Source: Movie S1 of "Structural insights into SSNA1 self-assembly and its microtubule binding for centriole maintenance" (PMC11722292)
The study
The authors examine the structure of C. elegans SSNA-1, how it assembles and binds microtubules, and what it does in embryos, using gene deletion and point mutants.

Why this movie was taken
As listed, it shows a live embryo with wild-type ssna-1, the reference for embryos lacking the gene. The embryo expresses GFP::histone (chromosomes, green), mCherry::β-tubulin (microtubules, red) and GFP::SPD-2 (centrosomes, also green, so they may overlap with red). Single panel, spinning disk confocal, 60× objective. The related figure covers 2-cell to 8-cell stages. The printed clock runs from 00:00 to 64:00, apparently min:s, over 65 frames, so about 1 min per frame. No scale bar is visible in the supplied frames.

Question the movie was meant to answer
How do the spindles, centrosomes and chromosomes behave in each cell through the early embryonic divisions?

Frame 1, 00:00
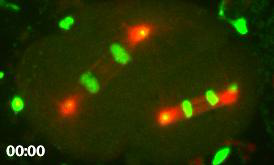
This is an early C. elegans embryo dividing from two cells to four. Normally, each cell enters mitosis with two centrosomes, each with a centriole pair inside pericentriolar material that nucleates microtubules. SPD-2 helps build that material. Each daughter inherits one centrosome, whose centrioles must separate and duplicate once to give the next spindle two poles. SSNA-1 is a centriole component; without it, centrioles fracture and form extra spindle poles (PMC12141670). This reference embryo, presumably wild type though unlabelled, tests whether centrosome number and bipolarity hold through successive divisions.

Both cells are now in anaphase. GFP::histone shows two compact chromatid masses per spindle, with no visible lagging chromatin, and mCherry::tubulin is concentrated at just two poles in each cell. The cell on the left, probably anterior AB, is ahead: its chromatin sets are about one and a half times farther apart and broader, and few microtubules remain between them. The other, probably P1, keeps dense microtubules between poles and chromosomes. That lead fits AB's known earlier division. SPD-2 marks the poles as compact foci; at P1's outer pole it lies beside the tubulin peak, probably because the pole moved between the two exposures, so this is not evidence of a split or extra centrosome. Among the bright histone bodies around the embryo, those at the anterior edge may be polar bodies; others are probably maternal nuclei.

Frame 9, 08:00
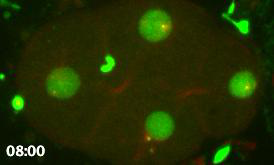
Both cells leave mitosis and divide, giving four interphase cells: by position, probably ABa, ABp, EMS and P2. AB's lead persists: its daughters' chromatin has already decondensed into rounded nuclei at 01:00, whereas P1's stays compact until about 03:00. All four nuclei then swell, and P2's remains smallest. Curved tubulin bundles between sisters are probably compacted spindle midzones ending in midbodies.

The centrosomes shed most of their tubulin, first in AB's daughters and last in EMS, as expected when mitotic pericentriolar material disassembles. What remains resolves into paired SPD-2 foci: in ABp and in P2's pole by 02:00, although P2's chromatin is still compact, and in EMS by 06:00. These probably mark separated centrioles, the normal prelude to one new centrosome pair per cell. P2's pair overlaps again before parting at 05:00. ABa's pair is not clearly resolved.

The foci then approach the nuclei, perhaps drawn by dynein, but not together. In ABp one appears at the nuclear edge by 04:00 while the brighter one lies well away, arriving by 07:00; in EMS one still trails at 08:00.

One bright histone body moves inward from the edge with AB's furrow, so it is probably a polar body.

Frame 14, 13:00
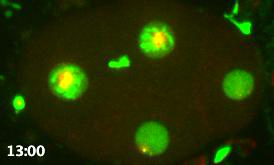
ABa and ABp enter prophase together, while EMS and P2 remain in interphase. Histone-marked chromatin in the AB daughters turns from smooth at 08:00 to granular by 10:00, then to coarse threads as chromosomes condense. Their nuclei stay round, so the envelopes are probably still largely intact. From 09:00 their centrosomes gain tubulin, as expected when SPD-2 and PLK-1 drive pericentriolar material assembly. In other work, anterior enrichment of PLK-1 helps explain AB's faster cycle.

ABa now shows two tubulin centres, at 09:00–10:00 and again at 12:00, supporting one centrosome pair. They merge at 11:00 and 13:00, and ABp shows a single mass, probably because centrosomes on opposite nuclear faces overlap along the viewing axis. This would suit the known left–right tilt of AB spindles, but ABp's number remains unproven.

EMS's trailing SPD-2 focus nears its nucleus, leaving two foci there by 13:00. The midzone bundles fade by about 12:00. The presumed polar body stays compact.

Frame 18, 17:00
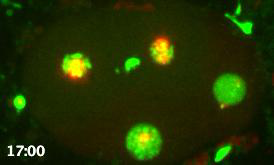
ABa and ABp break down their nuclear envelopes and assemble spindles. At 14:00 condensed, rod-like chromosomes still lie in a haze of unbound GFP::histone; by 15:00 that haze is gone and the cytoplasm is slightly brighter, so the nuclear permeability barrier probably fails in both cells within that minute. Microtubules can then reach the chromosomes, which gather tightly around the tubulin by 16:00–17:00, consistent with prometaphase congression. ABp shows two tubulin centres at 15:00 and 17:00, which supports the bipolarity left open earlier. ABa's two centres, clear at 14:00–15:00, overlap again, probably because its spindle is tilted toward the viewer.

EMS enters prophase next: its chromatin turns granular at 16:00–17:00 and tubulin accumulates over its nucleus, though its two centrosomes are no longer resolved. P2's chromatin stays smooth while its two foci move to nearly opposite sides of the nucleus, probably by dynein-driven separation. This order, AB daughters, EMS, then P2, matches the known lineage timing.

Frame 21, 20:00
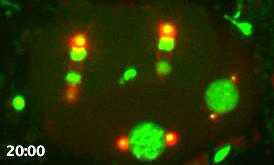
ABa and ABp reach anaphase almost together. At 19:00 each still has one chromatin mass overlapped by spindle tubulin; by 20:00 two compact sets stand well apart with only sparse microtubules between them. Separase has probably cut cohesin within that minute, and the spindles lengthened. No lagging chromatin is visible. ABa has two poles, confirming bipolarity. ABp's second pole is faint beside dimmer chromatin, probably because that end tilts out of focus.

EMS advances through prophase as its chromosomes condense into threads. Its tubulin mass at 17:00 resolves into two centrosomes over the nucleus at 18:00, then at opposite sides along the anterior–posterior axis by 19:00. This supports one pair. It also fits the known rotation of EMS's centrosomes and nucleus, driven by dynein and oriented by P2 signals, though late centrosome separation could look similar.

P2's two centrosomes, now on opposite sides of the nucleus, slowly gain tubulin while its chromatin turns slightly granular, suggesting early prophase.

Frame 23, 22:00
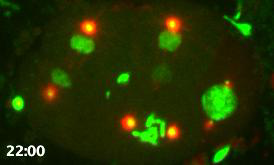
EMS breaks down its nuclear envelope: its thickening chromosomes still sit in a round histone haze at 21:00, but by 22:00 the haze is gone and separate rods lie between two centrosomes. They are not yet aligned, one reaching toward the anterior pole, so this is early prometaphase. The centrosomes keep a roughly anterior–posterior axis. SPD-2 and tubulin separate briefly at 21:00, probably because the centrosomes moved between channel exposures; this is not evidence of extra centrosomes.

ABa and ABp enter telophase. Their chromatin sets broaden and dim as they decondense, though ABp's lower set is also out of focus. The poles still hold much tubulin, so centrosome disassembly lags. ABa's lower set and pole swing anteriorly while its upper pole moves the other way, skewing the axis by about 20°, as in the known skew of ABa and ABp driven by chiral cortical flow (PMC7394549).

P2's chromatin coarsens further, supporting prophase. The small histone piece beside the presumed polar body since 14:00 now lies farther from it, and is probably a fragment.

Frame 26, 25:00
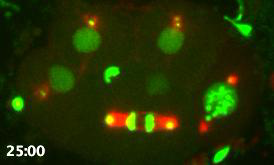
EMS moves from scattered chromosomes to anaphase in three minutes. Most chromosomes gather between the poles by 23:00, with one group lagging on the anterior side; by 24:00 they form one tight plate, and by 25:00 two parallel chromatid sets with no visible laggard. The pole-to-pole distance grows by nearly half in the last minute, while each set's distance to its pole hardly changes. Spindle elongation therefore accounts for nearly all of the separation, probably through cortical pulling and midzone forces. Just two SPD-2-marked poles confirm bipolarity.

ABa's and ABp's daughters enter interphase: their nuclei round up and swell while centrosomes shed tubulin. SPD-2 in ABp's upper daughter resolves into two foci by 25:00, probably separated centrioles, as in the previous cycle.

P2 is still in prophase, with chromosomes forming discrete pieces inside a round nucleus and centrosomes gaining tubulin. A spot between its nucleus and ventral centrosome at 25:00 is probably that centrosome's own SPD-2, offset from tubulin by movement between exposures, rather than chromatin escaping the nucleus.

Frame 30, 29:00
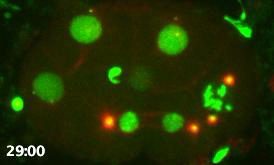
P2 breaks down its nuclear envelope between 28:00 and 29:00, the last of the four cells to do so. Its thickening chromosomes sit in a round histone haze until then; by 29:00 the haze is gone and unaligned clumps lie between two SPD-2-marked centrosomes, as in prometaphase.

EMS finishes anaphase: its chromatid sets part quickly until 27:00, then hardly farther, while pole-to-chromatin distance stays nearly constant, again favouring spindle elongation. Daughters MS and E, named by position, round up their decondensing nuclei by 29:00. A slight ventral notch suggests furrowing. MS's centrosome keeps more tubulin than E's.

The three in-focus AB granddaughters lose most centrosomal tubulin while their nuclei swell. In each, SPD-2 resolves into two small foci that move apart around the nucleus, supporting one separated centriole pair per cell. They do not always travel together: in ABp's upper daughter one reaches the nucleus by 27:00 while the other remains clearly outside it at 29:00.

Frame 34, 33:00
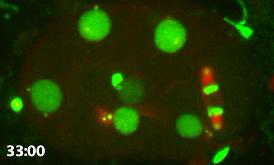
P2 completes the four-cell round of mitosis. Its scattered chromosomes gather between the poles at 30:00, with one arm still pointing at the dorsal centrosome, and form a tight, straight plate by 32:00, as expected for holocentric chromosomes. By 33:00 two compact chromatid sets have separated, with no visible laggard. Pole-to-pole distance grows by about half in that last minute while pole-to-chromatin distance shortens only slightly, so spindle elongation again dominates. The dorsal pole moves most; the ventral one stays near E. By position, the sets should go to C dorsally and P3 ventrally. P2 has just two SPD-2 poles. It takes about four minutes from envelope breakdown to anaphase, between about three in EMS and five in ABa and ABp. The stronger spindle checkpoint known in germline cells therefore leaves no clear delay here, at one-minute sampling.

MS and E nuclei swell as their centrosomes shed tubulin, E ahead. Each resolves into two close SPD-2 foci by 32:00–33:00, probably separated centrioles. The AB granddaughters remain in interphase, their chromatin smooth.

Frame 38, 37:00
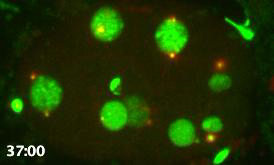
The AB granddaughters enter prophase as P2 completes mitosis. From 36:00 their chromatin turns granular, coarsest in ABp's upper daughter by 37:00, while their centrosomes regain tubulin, the same maturation seen in their mothers. ABp's upper daughter and ABa's anterior daughter each hold two centrosomes on roughly opposite sides of the nucleus, ready for bipolar spindles. ABa's upper daughter shows two at 36:00. The dim nucleus behind MS, probably the fourth AB granddaughter, also turns grainy and gains tubulin foci.

P2's chromatid sets keep separating until about 36:00. Spindle elongation provides about 70% of the separation between 33:00 and 34:00, with movement toward the poles adding the rest; after that, elongation accounts for nearly all of it. The interpolar microtubules fade, and C and P3 chromatin swells into small nuclei, P3's still lobed. Each inherits one centrosome, still holding tubulin.

MS and E remain smooth-chromatin interphase cells. Their SPD-2 foci approach the nuclei, but often merge, so separation is not yet established.

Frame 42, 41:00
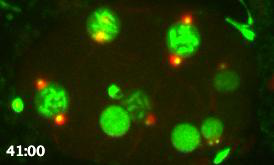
All four AB granddaughters pass through prophase together, preparing chromosomes and spindle poles while their nuclei stay closed. Chromatin that was granular at 37:00 condenses into coarse threads by 39:00–40:00 and thick rods by 41:00, clearest in ABp's upper daughter. The rods still lie within a round histone haze, so the nuclear permeability barrier probably still holds. Meanwhile, SPD-2 foci brighten and their tubulin halos enlarge, consistent with pericentriolar material growing and nucleating more microtubules. ABp's upper daughter and ABa's anterior daughter each keep two centrosomes on opposite nuclear faces. ABa's upper daughter shows a bright centre and a fainter one over its nucleus, supporting a pair; the dim fourth granddaughter shows only one clearly.

C and P3 enter interphase as their nuclei round up and swell and their centrosomes shed tubulin. P3's SPD-2 resolves into two foci by 40:00–41:00, probably separated centrioles; C's remains a faint single spot. MS and E swell with smooth chromatin. E shows close foci at 39:00–40:00 that are no longer distinct at 41:00, so its separation remains uncertain.

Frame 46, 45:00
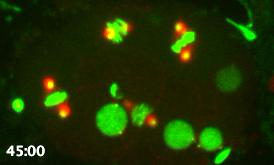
The AB granddaughters break down their nuclear envelopes and build spindles. ABp's upper daughter goes first among the in-focus cells: its histone haze disappears between 42:00 and 43:00, leaving scattered rods. Both ABa daughters follow by 44:00. At 45:00 ABa's anterior daughter has a tight, straight plate, at most two minutes after breakdown, and ABp's upper daughter a nearly straight one. ABa's upper daughter still shows clumps, probably because its spindle is tilted.

As chromosomes congress, the poles of the two in-plane spindles draw roughly 30% closer. The nucleus probably no longer holds them apart, while chromosome-attached microtubules pull them inward. The dim fourth granddaughter loses its haze by about 43:00 and shows two tubulin centres flanking its chromatin at 45:00, so all four now appear bipolar.

MS, E, C and P3 remain in interphase. P3's two SPD-2 foci move to opposite sides of its nucleus by 43:00, probably drawn by dynein. MS shows two widely separated foci by 45:00, supporting the separation left open earlier; E clearly shows only one.

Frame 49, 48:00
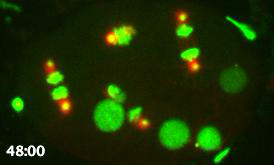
At least two AB granddaughters, and probably three, enter anaphase. ABp's upper daughter squares its plate to the spindle axis by 46:00, splits it into two parallel chromatid sets at 47:00 and parts them widely by 48:00. ABa's anterior daughter aligned its plate earlier but separates a minute later. Neither shows a visible laggard, and each keeps two SPD-2-marked poles.

Both spindles lengthen before their plates visibly split, probably from cortical pulling, though tilting into the plane could contribute. In the last minute, the chromatids also move closer to their poles: this accounts for somewhat over half the separation in ABp's daughter and about three-quarters in ABa's. Anaphase A therefore seems to contribute more here than in EMS.

The fourth granddaughter compacts its chromosomes between two poles at 47:00. By 48:00 a set lies by its lower pole, with its partner probably overlapping the polar body. ABa's upper daughter's tilted spindle hides its stage.

MS, E, C and P3 remain in interphase.

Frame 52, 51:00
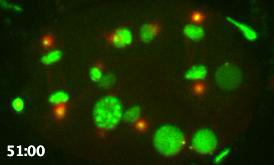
All four AB granddaughters finish separating their chromatids and begin leaving mitosis. In ABa's anterior daughter and ABp's upper daughter, pole-to-pole distance grows by about 60% and 40% respectively, fastest in the first minute, while pole-to-chromatin distance changes little. Anaphase B therefore takes over from the earlier anaphase A-like phase. ABa's upper daughter, whose stage was hidden, resolves into two chromatin sets at 49:00. The fourth granddaughter's upper set draws away behind the polar body with a faint pole beyond it, confirming its suspected anaphase. Each of the four cells shows two poles and no visible laggard.

By 51:00 some sets broaden and dim, suggesting early decondensation. SPD-2 fades relative to tubulin at several poles, consistent with pericentriolar material beginning to disassemble; in other work, SPD-2 leaves before the SPD-5 scaffold (PMC7147112).

MS enters prophase: its smooth chromatin becomes granular by 50:00 and coarser by 51:00, while tubulin appears ventral to its nucleus, probably at a maturing centrosome. E, C and P3 remain in interphase.

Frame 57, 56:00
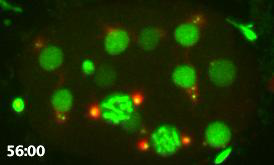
MS and E go through prophase, MS about one to two minutes ahead. MS chromatin coarsens into thick rods by 55:00–56:00; the gaps between them darken, but envelope breakdown is not yet certain. E turns granular at 52:00 and threadlike later. MS shows two centrosomes flanking its nucleus by 53:00, and both gain SPD-2 and tubulin. E's two are clear by 54:00, settling its doubtful pair. MS's centrosome axis turns roughly 25° toward anterior–posterior between 53:00 and 55:00, and a little more by 56:00, at nearly constant spacing, so the nucleus and centrosomes probably rotate together, driven by cortical dynein; E's axis already lies that way.

The eight AB great-granddaughters enter interphase: nuclei round up by 53:00, then swell, while centrosomes shed tubulin. In three of them SPD-2 resolves into two foci; in ABp's upper daughter's ventral progeny their spacing roughly doubles from 54:00 to 56:00, consistent with centriole separation as residual pericentriolar material disperses. The others are too blurred to count.

C and P3 remain in interphase.

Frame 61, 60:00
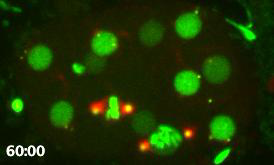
MS breaks down its nuclear envelope between 57:00 and 58:00 and builds a bipolar spindle. Its round histone haze vanishes in that minute; rods scattered unevenly at 59:00 gather into an almost straight plate by 60:00, though full alignment is not certain from one frame. The poles stay near nuclear width until 58:00, then draw roughly a quarter closer as microtubules presumably capture the chromosomes. Meanwhile the spindle axis turns nearly onto anterior–posterior, completing the earlier rotation. Just two SPD-2-marked poles confirm MS's bipolarity.

E remains in late prophase. Its thickening chromosomes crowd the dorsal side of a nucleus that still holds haze, between two centrosomes. C and P3 remain in interphase, P3 with two foci at its nucleus.

In the in-focus AB great-granddaughters, centrosomal tubulin fades, leaving small SPD-2 foci. One cell's pair separates to opposite sides of its nucleus. In the ventral daughter of ABp's upper daughter, one focus reaches the nucleus while the other lies about a nuclear radius away, trailing as in EMS earlier.

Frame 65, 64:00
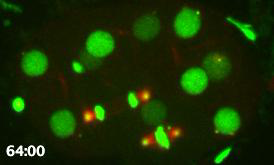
MS enters anaphase while E builds its spindle, two to four minutes behind. MS's plate is irregular at 61:00 and straight at 62:00; by 63:00 its chromatids separate without a visible laggard. Spindle elongation provides about two-thirds of their separation through 64:00 and movement toward the poles the rest. The posterior pole also swings dorsally.

E loses its histone haze between 61:00 and 62:00, marking envelope breakdown. Chromosomes with one trailing arm gather into a plate by 64:00 as the poles draw nearly 30% closer, probably under microtubule pulling. A small spot near its posterior pole could be unaligned chromatin or another cell's SPD-2 focus.

C probably starts prophase: its nucleus turns slightly granular and tubulin collects around its SPD-2. P3 and the AB great-granddaughters remain in interphase. In the ventral daughter of ABp's upper daughter, the trailing SPD-2 focus closes most of its gap to the nucleus by 63:00.

Every resolved spindle has been bipolar. That fits wild-type ssna-1, since about 90% of deletion embryos form at least one multipolar spindle between the second and fourth cell cycles (PMC12141670), but one embryo cannot prove genotype.

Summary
In this embryo, each cell repeats one cycle. Its inherited centrosome splits into two, these mature to nucleate microtubules, and the resulting bipolar spindle gives each daughter one pole. AB and P1 are in anaphase at 00:00 and produce four cells. As centrosomal tubulin falls, SPD-2 resolves into paired foci, probably separated centrioles, which move to nuclei, probably by dynein. In prophase, chromatin condenses and the centrosomes regain SPD-2 and tubulin. Envelope breakdown lets microtubules reach chromosomes, which gather into a plate and split.

Cells enter anaphase in a staggered order: ABa and ABp by 20:00, EMS at 25:00, P2 at 33:00, then the AB granddaughters around 47:00–49:00 and MS at 63:00. E reaches a near-aligned plate at 64:00, C is probably in early prophase, and P3 remains in interphase. This staggering fits known lineage timing, in which inherited differences in regulators such as PLK-1 contribute. EMS and MS centrosome axes also turn toward anterior–posterior before anaphase.

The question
The movie answers this clearly for in-focus cells and partly for the whole embryo. Every resolved spindle has two SPD-2-marked poles, and no lagging chromatin is visible in anaphase: AB and P1 (00:00), ABa and ABp (20:00), EMS (25:00), P2 (33:00), AB granddaughters (48:00–51:00) and MS (63:00–64:00). E's bipolar spindle has not yet divided, and a spot near one pole is unexplained. Tilted or deep AB spindles and several interphase centrosome pairs are poorly resolved. SPD-2 foci suggest centriole separation but do not show duplication. The companion deletion movie differs sharply: AB descendants carry clusters of small nuclei, and P2 forms a three-armed spindle, although EMS, MS and E there look bipolar. This supports reading the present movie as wild type, and fits published work in which wild-type spindles are always bipolar and centrioles lacking SSNA-1 fracture (PMC12141670).

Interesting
1. Anaphase mechanics seem to differ between cells. EMS separates chromatids almost entirely by spindle elongation and P2 about four-fifths. In AB granddaughters, movement toward poles first supplies half or more; in MS, about a third. Cell size or cortical pulling could explain this. Confidence is moderate, given one-minute sampling and tilted spindles. Fast 3D tracking with reduced GPR-1/2 would test it.

2. Cycles lengthen. AB-lineage anaphases are just over 20, then 27–28 minutes apart, while EMS to MS takes 38. By its printed clock the deletion embryo is faster: EMS divides at 19:00 rather than 25:00 and MS is in metaphase 24 minutes later. Even MS's daughters normally cycle in 22–24 minutes (PMC4152275). Normal lineage slowing alone therefore probably does not explain this embryo; lower temperature or light stress might. The lengthening is clear; its cause is not. Varying light dose and temperature, then timing S phase with a replication marker, would separate these.

3. Separated SPD-2 foci repeatedly behave unequally, one reaching the nucleus while the other trails: in ABp (04:00), EMS (07:00), ABp's upper daughter (27:00–29:00) and that cell's ventral daughter (57:00–63:00). In each, the trailing focus later nears the nucleus. Centriole age or residual midzone microtubules might cause this. Confidence is moderate that it recurs, low for any cause. Photoconverted centriole labels and partial dynein depletion could test it.

